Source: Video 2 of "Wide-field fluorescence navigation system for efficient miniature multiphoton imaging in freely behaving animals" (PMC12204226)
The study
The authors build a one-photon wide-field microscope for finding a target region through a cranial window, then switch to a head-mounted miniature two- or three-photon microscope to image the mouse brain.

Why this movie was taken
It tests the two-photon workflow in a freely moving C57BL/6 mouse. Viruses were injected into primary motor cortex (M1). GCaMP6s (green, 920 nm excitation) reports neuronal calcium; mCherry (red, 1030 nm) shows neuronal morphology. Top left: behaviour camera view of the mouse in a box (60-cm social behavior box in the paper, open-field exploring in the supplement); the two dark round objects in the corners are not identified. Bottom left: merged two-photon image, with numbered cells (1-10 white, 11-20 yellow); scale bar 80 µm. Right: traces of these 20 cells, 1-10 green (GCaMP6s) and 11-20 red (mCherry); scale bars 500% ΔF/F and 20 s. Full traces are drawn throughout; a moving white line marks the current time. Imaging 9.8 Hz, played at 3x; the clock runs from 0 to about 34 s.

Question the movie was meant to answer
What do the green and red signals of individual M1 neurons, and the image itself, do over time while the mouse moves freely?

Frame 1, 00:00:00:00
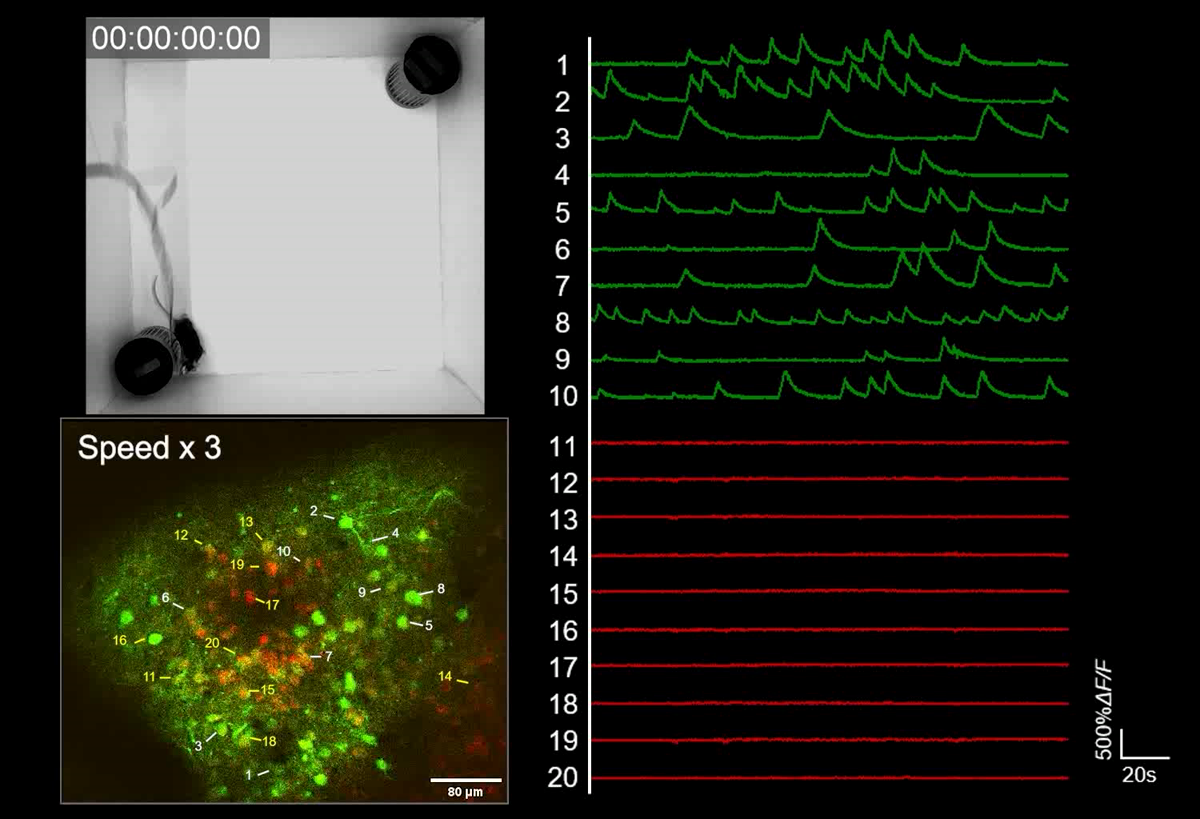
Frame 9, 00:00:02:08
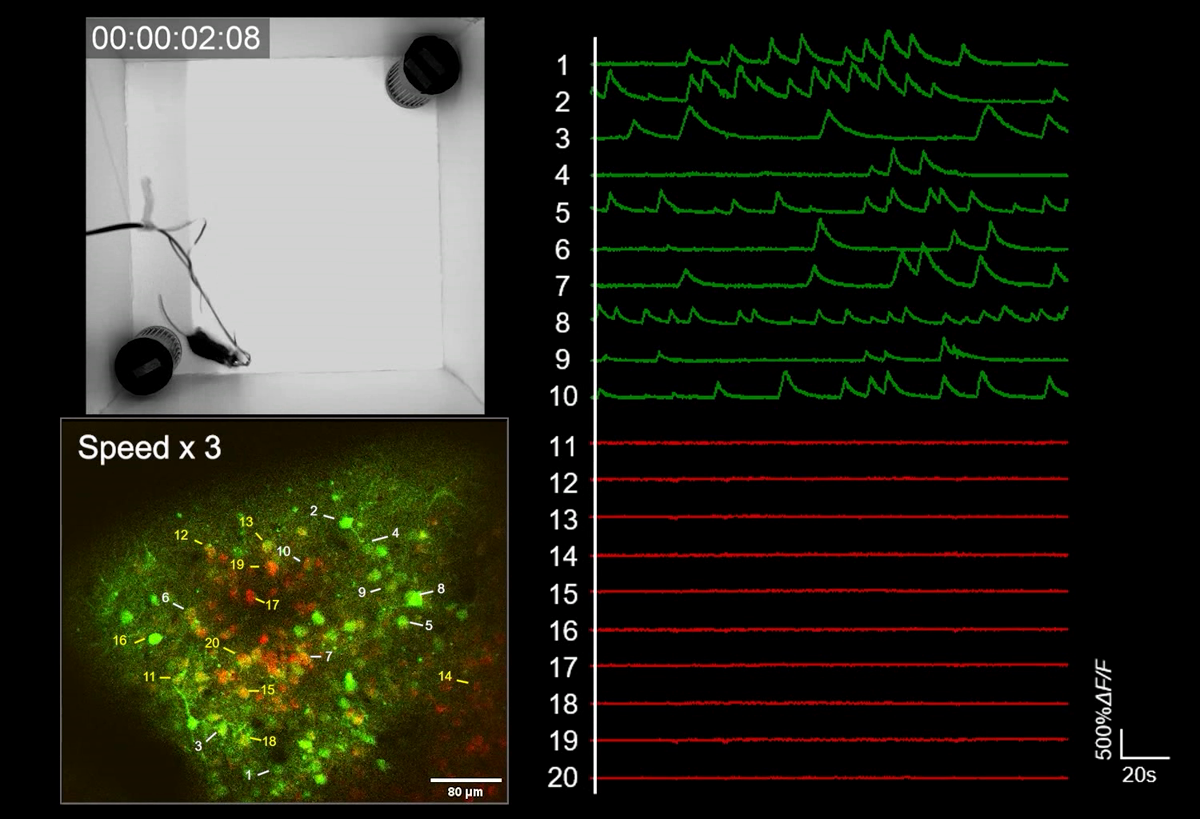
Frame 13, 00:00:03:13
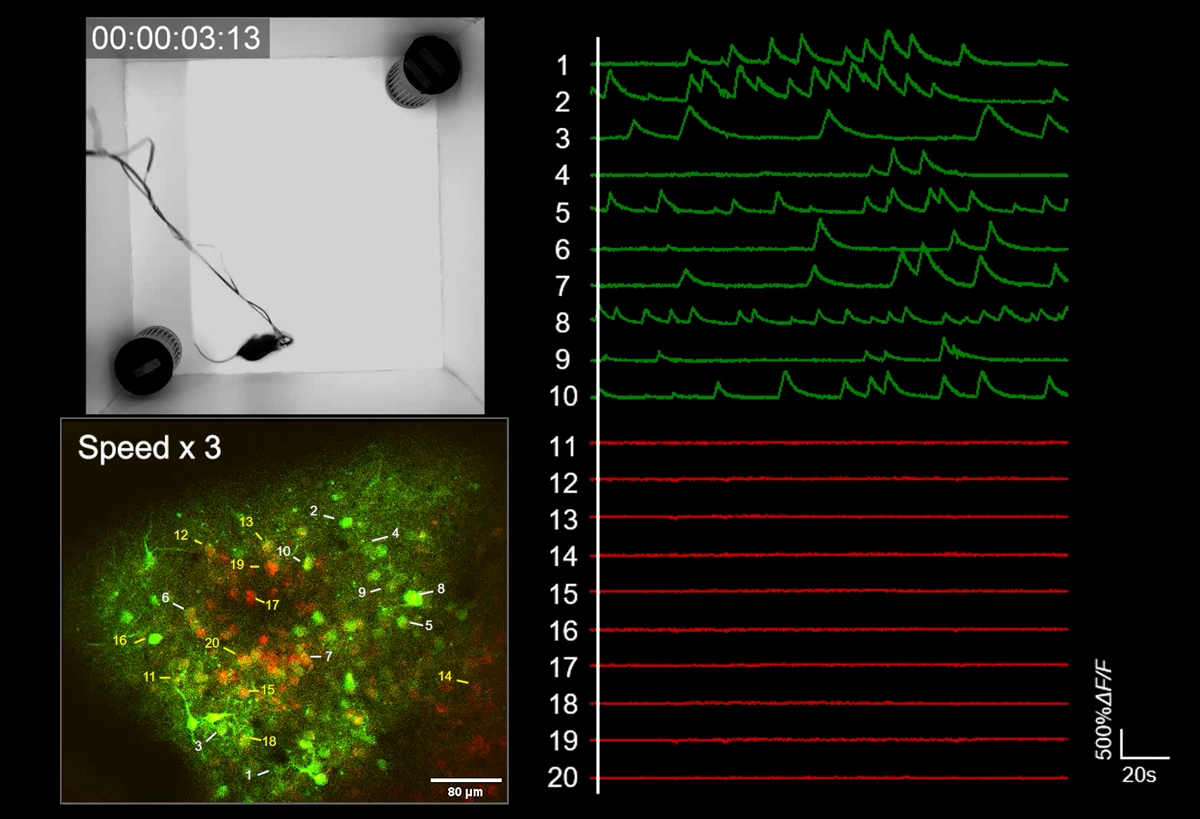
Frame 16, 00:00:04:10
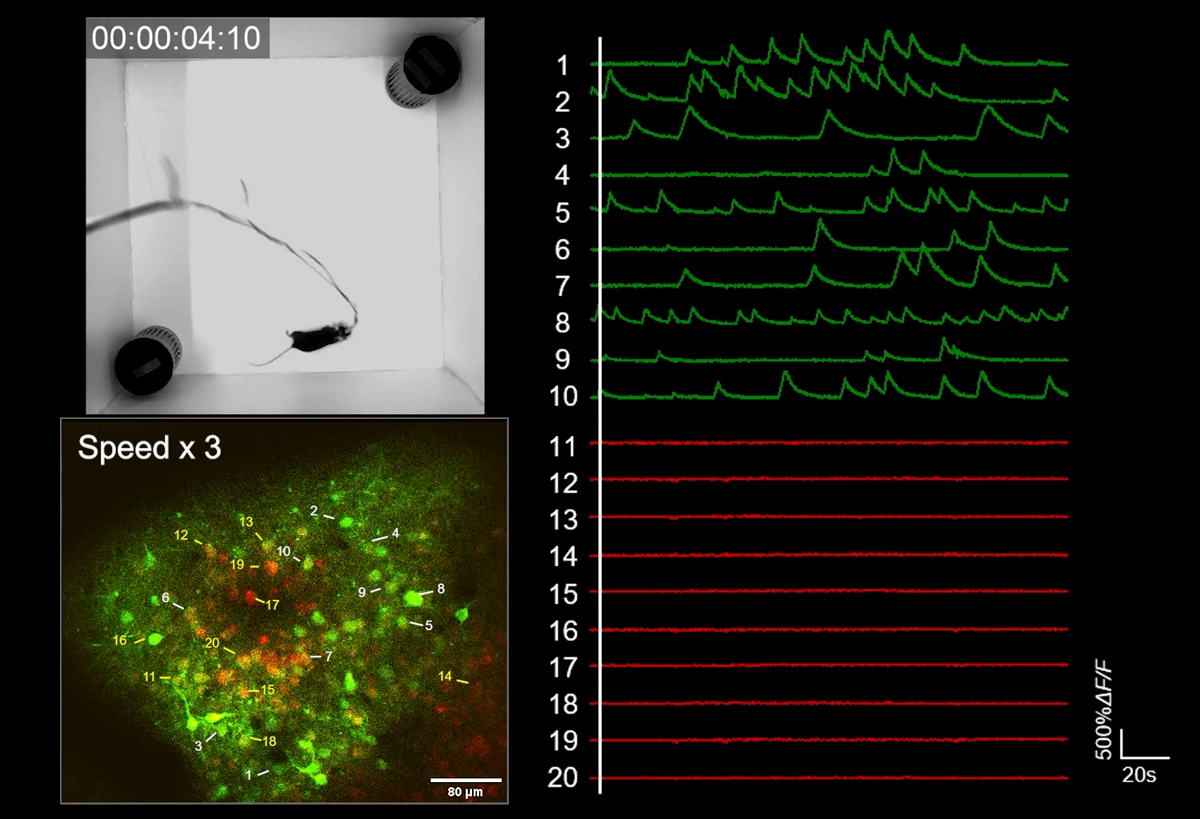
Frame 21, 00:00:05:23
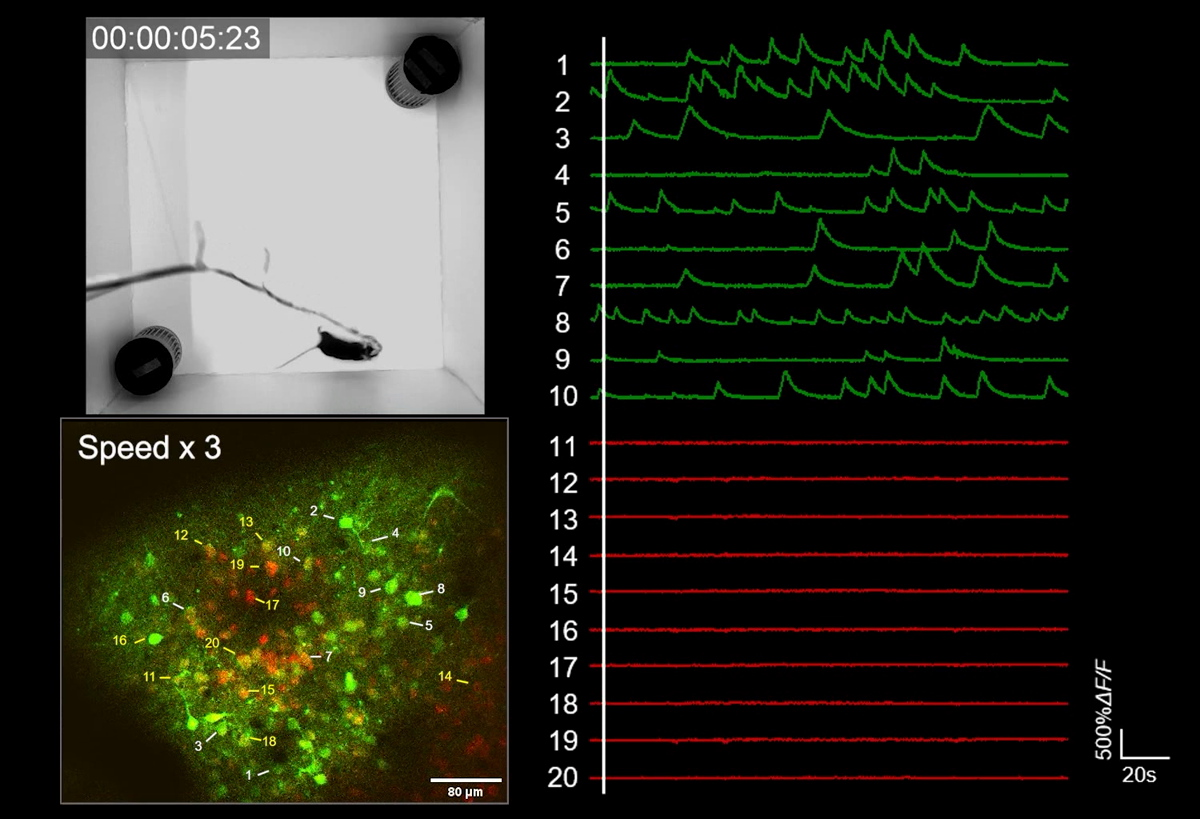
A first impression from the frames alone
Spatially separated neurons share large, slow events about a minute apart. Seen in the drawn traces, read by eye: cells 3 and 7 both have large rises near 40 s, near 100 s and near 170 s. Cell 6 joins near 100 and 170 s, and cells 1 and 2 begin strong activity near 40 s. Such coincidences are almost absent in the 34 s that are imaged here, where activity passes among small subsets. Inference: a slow, shared drive such as arousal, a behaviour repeated about once a minute, or a recurring ensemble could synchronise them. Three events cannot establish a rhythm, and the corresponding images and behaviour are not shown.

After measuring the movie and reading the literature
Neurons' shared minute-scale events are not established
Three mouse motor-cortex neurons appear to light up together about once a minute, but all three rose within six seconds of one another only twice, there was no steady rhythm, and the overlap did not stand out once every possible grouping was considered.

The decisive tests cannot be run: the movie stops at 34.5 s, before all three reported events, so there are no images, behaviour or pupil for them. What can be tested is timing in the drawn traces, which follow the pixels for six of six cells clearly active in the imaged part.

The first reader saw three M1 neurons apparently switching on together near 40, 100 and 170 s. Rises do exist there. Cells 7 and 3 rise 0.8 s apart in the first event, but the three cells spread over 5.8 s in the second and 5 s in the third. All three cells come within 6 s in two of cell 6's three events, and within 3 s in none. GCaMP6s decays slowly, so such rises look more joined than they are. Cell 7's two largest transients have no partner in cells 3 or 6, and each of those cells has an unshared event. Intervals run from 10 to 65 s, so there is no steady minute beat. The largest coincidences, five or six of ten cells near 115 and 123 s, do not include this trio.

Against shifted data, the 3-7 correlation is 0.11 (p=0.25), and the trio ranks 20th of 120. Matching at ±2 and ±3 s is at chance. Results against my reading appear at 6 s: the trio is above chance before correction (p=0.013 and 0.021), as is pair 3-7 (p=0.010 and 0.018). Over all triples the trio's p becomes 0.29 and 0.47; over all pairs and windows the pair's becomes 0.31 and 0.67. Sensitivity is good for 1 s jitter (92%) but only 30 of 60 for 3 s jitter. Tight synchrony is therefore disfavoured, while loose coupling remains possible.

Some co-activation may exist elsewhere: the seven other cells, without the neighbouring pair 5-9, exceed circular-shift chance at all five windows (p=0.006-0.037, interval shuffle 0.009-0.098), uncorrected. That does not rescue the reported trio.

Motion is a poor general cause. Red traces dip by up to about 30% near 36 and 56 s, the first just before event 1, but not at events 2 and 3, and green rises are much larger.

The paper plots these traces in Fig. 6(g) as representative examples without discussing synchrony. Slow arousal-linked coupling and movement-linked M1 activity are known. I infer that chance and selection most likely explain the trio (about 60%), with loose shared state next (about 30%).

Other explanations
1. Loose seconds-wide co-activation from a shared state or movement, about 30%. For: the uncorrected 6 s results above; total ±3 s coincidences over 45 pairs 190 v 165.5, p=0.04; among the seven other cells alone, without 5-9, circular-shift p=0.006-0.037 at all five windows, interval-shuffle p=0.009-0.098. Against: excluding 5-9, totals over all ten cells are p=0.055-0.47 (circular) and 0.08-0.55 (interval). The excess is clearer in the cells outside the reported trio, so it does not support this trio in particular. Behaviour and pupil are untested.

2. A recurring 3-6-7 ensemble with a one-minute rhythm, about 5%. For: 2 of 3 cell-6 events join. Against: 6 precedes 3 in event 2 and follows it in event 3; intervals 10-65 s; unshared large events.

3. Motion, focus or optical crosstalk causing the trio's rises, about 5%. For: shared mCherry dips up to 1.8 px (about 30% by the 29-px, 500% bar) near 35-37 and 56 s, in cells 12, 13, 16, 19; the first immediately precedes event 1, so displacement there is possible. Against: mean red change in events 2 and 3 windows is +0.21 and +0.11 px (SD 0.23); trio rises at the three events are 14-32 px; the 56 s dip brings no 3/7 rise. Labels are about 145-165 µm apart. Axial motion was not measured directly. Pair 5-9, about 50 µm apart, is the strongest pair by interval shuffle (±2 s p=0.002); contamination there cannot be excluded.

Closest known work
Nearest: PMC6458908 (opened in passages): in mouse medial prefrontal cortex, single-unit coupling to population rate extends to infraslow times, and at ≤0.1 Hz population rate follows pupil-indexed arousal. Same: slow shared drive is a known kind of activity. Different: area, electrophysiology, long recordings, pupil measured.
PMC5383702 (opened in passages): M1 layer 5 bulk calcium transients accompany movement in freely moving mice, starting about 136 ms before. Same: M1, free movement. Different: bulk signal, movement measured.
PMC8376248 (not opened, abstract opening only): layer 2/3 ensembles in visual cortex. PMC8118626 (not opened, abstract opening only): shuffled surrogates for correlated prefrontal activity.
Left as new: nothing established.

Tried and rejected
Two cell-6 detections were removed by hand: 31.7 s (about 3 px, and the pixels follow it moderately, best r 0.76, a check, so it may be a small real event) and 138.3 s (trace overlap with cell 7). Other events under 4.5 px were dropped for a check onward. The first triple-span test used 300 shuffles (p=0.003 and 0.017); 1,500 gave 0.013 and 0.021. In a check one pair beat the interval shuffle at its resolution floor (p=0.0007, family-wise 0.0); it was not named there, and the repeat has 5-9 as the best. First red-trace script failed, rerun in a check. In-plane drift at most 0.1 px and no duplicated frames, but only for 0-34 s and with fixed labels in the image. Video 1 correlations (median 0.74 raw, 0.47 local) not used. Fig. 6(f) was judged by eye only.

